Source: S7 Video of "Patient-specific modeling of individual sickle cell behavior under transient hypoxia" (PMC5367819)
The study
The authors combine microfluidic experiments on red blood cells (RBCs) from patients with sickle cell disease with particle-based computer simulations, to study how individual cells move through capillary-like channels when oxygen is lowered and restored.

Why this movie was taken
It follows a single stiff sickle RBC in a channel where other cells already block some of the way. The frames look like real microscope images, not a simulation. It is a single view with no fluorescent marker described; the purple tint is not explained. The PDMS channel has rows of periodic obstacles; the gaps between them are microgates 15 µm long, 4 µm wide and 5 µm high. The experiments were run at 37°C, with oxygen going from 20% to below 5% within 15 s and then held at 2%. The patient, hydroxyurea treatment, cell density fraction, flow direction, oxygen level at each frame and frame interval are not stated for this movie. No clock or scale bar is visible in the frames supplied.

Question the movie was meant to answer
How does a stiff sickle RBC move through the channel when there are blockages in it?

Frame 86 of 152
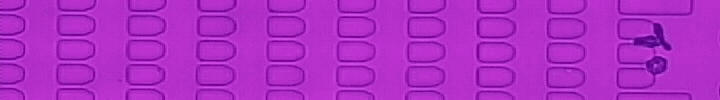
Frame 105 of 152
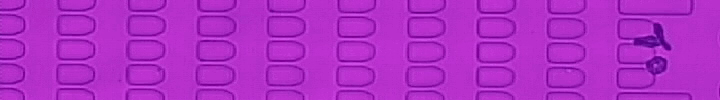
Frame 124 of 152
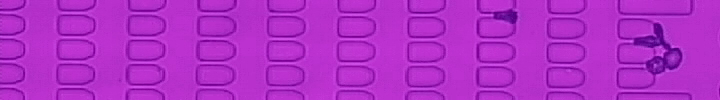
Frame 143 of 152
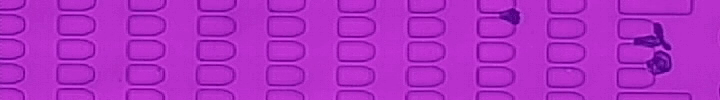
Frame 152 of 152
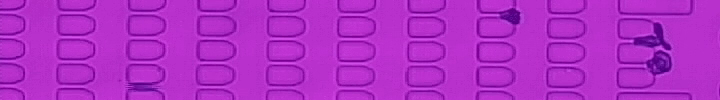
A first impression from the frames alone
The jammed cell backs upstream, starting near the moment the entrance plug gains a cell. Seen: the front withdraws by about 2 µm, mostly before 143, and the retreat appears to slow, ending in a shorter, rounder cell. It begins between about 124 and 130, overlapping the captured cell's slip onto the rounder lodged cell at 126. Inference: two untested ideas fit. Sealing a leaky entrance gate could lower pressure behind the third row and let the cell recoil. Alternatively, the cell could wedge itself out of the tapered gate mouth as it rounds or stiffens, which would weaken the earlier statement that sickling could not readily move it upstream. The normal-speed cell at 152 is in another lane and much later, so it does not exclude a local or brief pressure change.

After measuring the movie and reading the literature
Jammed sickle cell shortens and backs out slightly
A sickle red cell wedged in a narrow gate pulled its tip back against the flow by about two and a half micrometres while it shortened, and one of four cells tracked in other movies did so more weakly, but the cause (a change in the cell or a change in pressure) was not measured.

What could not be tested comes first. Pressure, oxygen and haemoglobin polymer are not recorded, and no tracer cell crosses S7 in frames 127-149. The cause is therefore inference.

The movement itself is real. A sickle red cell stops in a third-row gate at about frame 122-123, then backs upstream. Its tip withdraws by 6.3 px (about 2.6 µm) by frame 152, its rear and centroid follow by less, and its length falls by 14%. Drift correction leaves 6.15 px.

The first reader's pressure idea was that a captured cell sealed a leaky entrance gate. The jump of that cell lies between frames 125 and 126. The tip had already moved 0.14 px at 124 and 0.44 px at 125, and its speed peaks smoothly at 129-130, so the jump is a poor trigger. First contact at 120-121 is not excluded. A resistor estimate with assumed gate numbers gives 2% or less.

The other idea, that the cell wedges itself out as it rounds or stiffens, fits the shortening better. It is not proven. I tracked five gate-entering cells through eight arrests; two cells retreat. The second, at the left edge of S3, moves by about 1 µm and later creeps forward by 0.6 px.

Several results cut against a simple sickling story. In S7 the darkness rises by 13% after lighting correction, later than the shortening, but the S3 cell shows no whole-cell darkening. S3's right-edge cell arrives as pale as the S7 cell and stays still. My earlier link between arrival darkness and retreat is withdrawn. In S3 a cell also stacked on a plug at frames 436-449, and tracer steps during the retreat were lower than before it (3.55-4.6 against 6.25 px/frame, few cells). A flow change is therefore a live rival. On the other side, S3 sickle 1 showed no lasting retreat when a cell lodged upstream at about frame 157.

I give a cell-intrinsic cause about 60%, split evenly between continuing sickling and passive relaxation, and pressure or flow causes about 35%.

All six figures of the source were viewed, and none shows this; S1 Text could not be opened. The caption says only that the cell gets stuck. The nearest paper opened, PMC6190292, reports that red cells held in a constriction shorten and then darken over minutes. What remains as new is upstream movement within seconds in a sickle-cell assay, in two cells: a small new case of a known kind.

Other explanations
1. A plug gaining a cell lowers the driving pressure (about 20%). For: in both retreats (2 of 2) a cell joined a plug in view shortly before: S7 contact at 120-121, S3 stacking at 436-449. Against: S7 retreat starts before the slip and peaks 3-4 frames after it; S3 sickle 1 shows no sustained retreat when a flipping cell lodged upstream at about frame 157, though it is a different, darker cell. A toy resistor model gives 0.05-2% pressure change at row 3, with assumed gate numbers. S7 tracers at 150-152 step 10 and 22 px/frame, within the earlier range, but none cross in 127-149.
2. Device-wide flow fluctuation (about 15%). For: S3 tracer steps are lower during the retreat, medians 4.2, 3.55 and 4.6 px/frame in 464-518 against 6.25 in 421-446, few and different cells. Against: flow stays forward in S3; S3's right-edge cell does not retreat.
3. Passive relaxation after forced entry: inside the 60% cell-intrinsic share. PMC6190292 shows shortening then darkening, over minutes.
4. Drift, focus or threshold artefact (under 2% for S7).

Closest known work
Nearest: PMC6190292 (opened). RBCs held in a 3.24 µm constriction shorten (mean 15%) and then darken over 5 min. Same: shortening, and in S7 darkening after it. Left as new: seconds rather than minutes, hypoxic sickle-cell assay, and free movement upstream instead of servo-held position.
PMC5367819 (source, opened): same device, arrest and slow forward creep; no retreat.
PMC9963977 (opened by keyword): hypoxic sickle cells retained in slits, released on reoxygenation; no backward movement in the passages returned.
PMC7982466 (opened by keyword): review of capillary obstruction assays; no retreat in the passages returned.
PMC13303521 (abstract opening only): recovery time constants of RBCs in a constriction.
Du et al. 2015 was not found in the search and not read.

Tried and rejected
Drift and lighting. Slip at 126 as sole trigger. Lasting flow loss in S7. Withdrawn from my first version: 'cells already dark on arrival do not retreat' (failed), shared darkening of both retreating cells (failed), and the 17% figure (13% after normalisation). S3 tracking in a check jumped to pillar edges and was replaced by gate-row fronts. S3 sickle 1 fronts jitter by up to 1.1 px without a lasting shift (213.81 to 213.62). S4's last arrest lost the front at the end (nan); a check gives 30.5 to 30.0 for it without drift correction. S3 dwell frames against Fig 3c suggest about 30 fps, for S3 only.

